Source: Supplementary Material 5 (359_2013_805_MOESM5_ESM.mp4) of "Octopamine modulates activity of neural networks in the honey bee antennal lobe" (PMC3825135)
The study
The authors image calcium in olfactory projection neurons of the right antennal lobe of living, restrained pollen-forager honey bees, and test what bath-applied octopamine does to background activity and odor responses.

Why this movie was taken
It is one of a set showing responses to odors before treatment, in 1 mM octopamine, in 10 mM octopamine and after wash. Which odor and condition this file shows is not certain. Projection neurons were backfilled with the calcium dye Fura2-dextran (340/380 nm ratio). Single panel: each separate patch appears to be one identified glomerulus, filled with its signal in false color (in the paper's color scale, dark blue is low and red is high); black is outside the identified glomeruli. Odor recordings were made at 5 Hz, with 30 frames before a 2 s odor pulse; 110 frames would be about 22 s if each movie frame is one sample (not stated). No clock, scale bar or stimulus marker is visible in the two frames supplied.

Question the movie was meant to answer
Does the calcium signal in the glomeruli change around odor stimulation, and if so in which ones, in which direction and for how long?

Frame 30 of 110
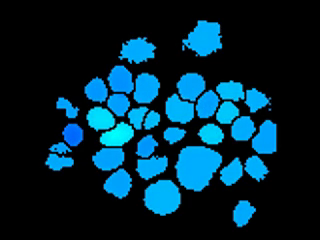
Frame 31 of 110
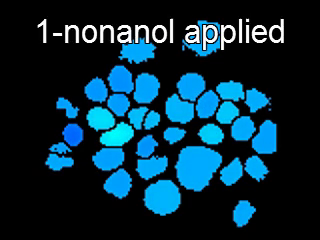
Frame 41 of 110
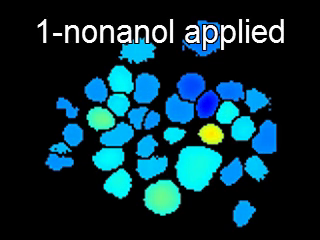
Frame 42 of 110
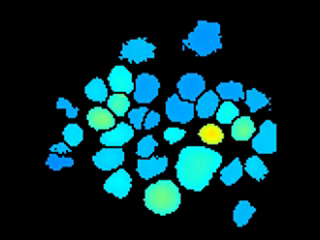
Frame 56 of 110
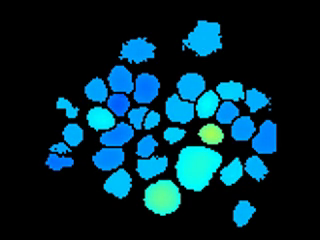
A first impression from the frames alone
Edge group strongly but mostly briefly recruited by 1-nonanol in 10 mM octopamine. Seen: at frame 34 nearly the whole edge group is high. By frame 47 only its strongest member is clearly raised. The notes' comparison of companion recordings says this group was weak relative to the round glomerulus before treatment and after wash, and strongest here. Inference: octopamine may expand the early odor pattern by adding phasic glomeruli rather than scaling all responses equally, perhaps through altered inhibition. One trial per condition cannot separate this from trial variation.

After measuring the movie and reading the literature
Octopamine widens bee brain's first nonanol response
With a high dose of octopamine on one bee's brain, seven neighbouring odor-processing units that normally react weakly to the scent 1-nonanol all reacted more strongly at scent onset, relative to two strong units, a shift the source paper already plots.

Limits first. The opened movies hold one trial per condition, apparently from one bee. They contain no saline series, second 10 mM nonanol trial or receptor block, so they can show a difference but not its cause.

In a bee's antennal lobe, 1-nonanol normally drives a few glomeruli strongly and most others little. I inverted the false color into a signal for 32 patches in this movie and five companions.

The observation holds. In 10 mM octopamine, 7 of 7 edge glomeruli rise at frames 32-34 (mean 0.252, against a largest pre-odor 3-frame mean of 0.020). The mean falls to 0.063 by 38-41, with the odor label still on. At 44-47 only 1 of 7, patch 22, is clearly raised.

Color scales differ between movies, so I compared ratios. Relative to strong glomerulus 29, the early response at 10 mM exceeds that before treatment, in 1 mM and after wash in 7 of 7 edge patches, one only barely. The group ratio is 0.16, 0.24, 0.60 and 0.29 for pre, 1 mM, 10 mM and wash. The round glomerulus goes 1.11, 0.78, 0.51, 1.12. This is redistribution, not uniform scaling.

Several results narrow the first reader's account. The edge group is not special: 22 of 32 patches rise at 10 mM, against 11 before treatment. Its brevity is not caused by octopamine: half-decay is at frame 36 before treatment, 34 in 1 mM and 35 in 10 mM. The later edge response rises too. Inhibited patches stay inhibited at 10 mM, and lose inhibition in wash, when the edge has fallen; visible loss of inhibition therefore does not track recruitment. With 2-heptanone the edge group is already strong in 1 mM, and larger in 10 mM (1 of 1 comparison).

Movement or scatter is unlikely, since adjoining patch 11 stays low and patch 12 goes negative, but raw images are unavailable. Drift may explain the incomplete return in wash, not the fall.

The source paper already contains the effect. Supplementary Figure S1a plots nonanol traces in all four conditions; its 10 mM panel shows a short block of raised signal at onset in many middle rows, with weaker top rows, and the caption says strong responses decrease and weak ones increase. Figure 5 gives 13 bees and a saline control. The text proposes disinhibition, untested here. Figures 2, 6, 7, 8, S3 and S4 were not opened as images.

The nearest other paper opened, PMC3929629, shows inhibition limiting response duration in moths. What remains new is small: adjoining location, and perhaps a larger early than late gain, in one bee.

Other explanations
1. Trial variation (about 12%). For: one trial per condition. Against: edge mean is about 12 times its largest pre-odor 3-frame mean, 7 of 7 members agree, and S1a, apparently another trial, has the same block.
2. Drift with time or repeated stimulation (about 8%). For: fixed order; wash edge/29 (0.29) stays above pre (0.16); inhibition does not return in wash; saline controls drift (Fig. 5b). Against: the edge falls from 10 mM to wash, and weak glomeruli did not change significantly in saline (Fig. 5b).
3. Display scaling (under 3%). Baseline-subtracted within-movie ratios cancel a linear scale; a non-linear or clipped scale was not ruled out.
4. Movement or scatter (about 3%). Against: adjoining patch 11 stays low, patch 12 goes negative in the same frames, pre-odor correlation within the group is 0.16. Raw images are not available, so not excluded.
5. Site of action outside the lobe (antenna, feedback): not separable here. The paper raises it; its AmOA1 knock-down supports at least part being in the lobe (text).

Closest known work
Nearest, opened: PMC3825135 (the source): same effect, conditions, traces and bars, with population statistics. Left over: only that the gaining patches adjoin in this one bee, and the onset/late split.
PMC3929629 (opened, passages): silkmoth projection neurons; picrotoxin lengthens spike responses, so inhibition limits response duration. Differs: GABA-A block, no octopamine, one pheromone channel.
PMC3807565 (opened, passages): AmOA1 receptors on inhibitory antennal-lobe neurons; a possible site, no odor responses in the passages read.
PMC4863144 (abstract only, not opened): acetylcholine modulates mouse glomerular responses in both directions.

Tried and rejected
Linear display scaling: rejected by within-movie ratios to two references. Duplicate frames 30-31: before the response, harmless. Exclusivity to the edge group: rejected (22 of 32 patches rise). Uniform gain: rejected, round/29 and 33/29 fall while edge/29 rises. Complete loss of inhibition at 10 mM: rejected, patch 12 stays negative. Octopamine making the edge response briefer: rejected, half-decay is similar pre, 1 mM and 10 mM. My earlier wording that sustained edge response is nearly unchanged: withdrawn, it rises too. Absolute calibration from published bars: not used, repeat identity unclear. Other folders on disk that I had not opened with the tool were not analysed.

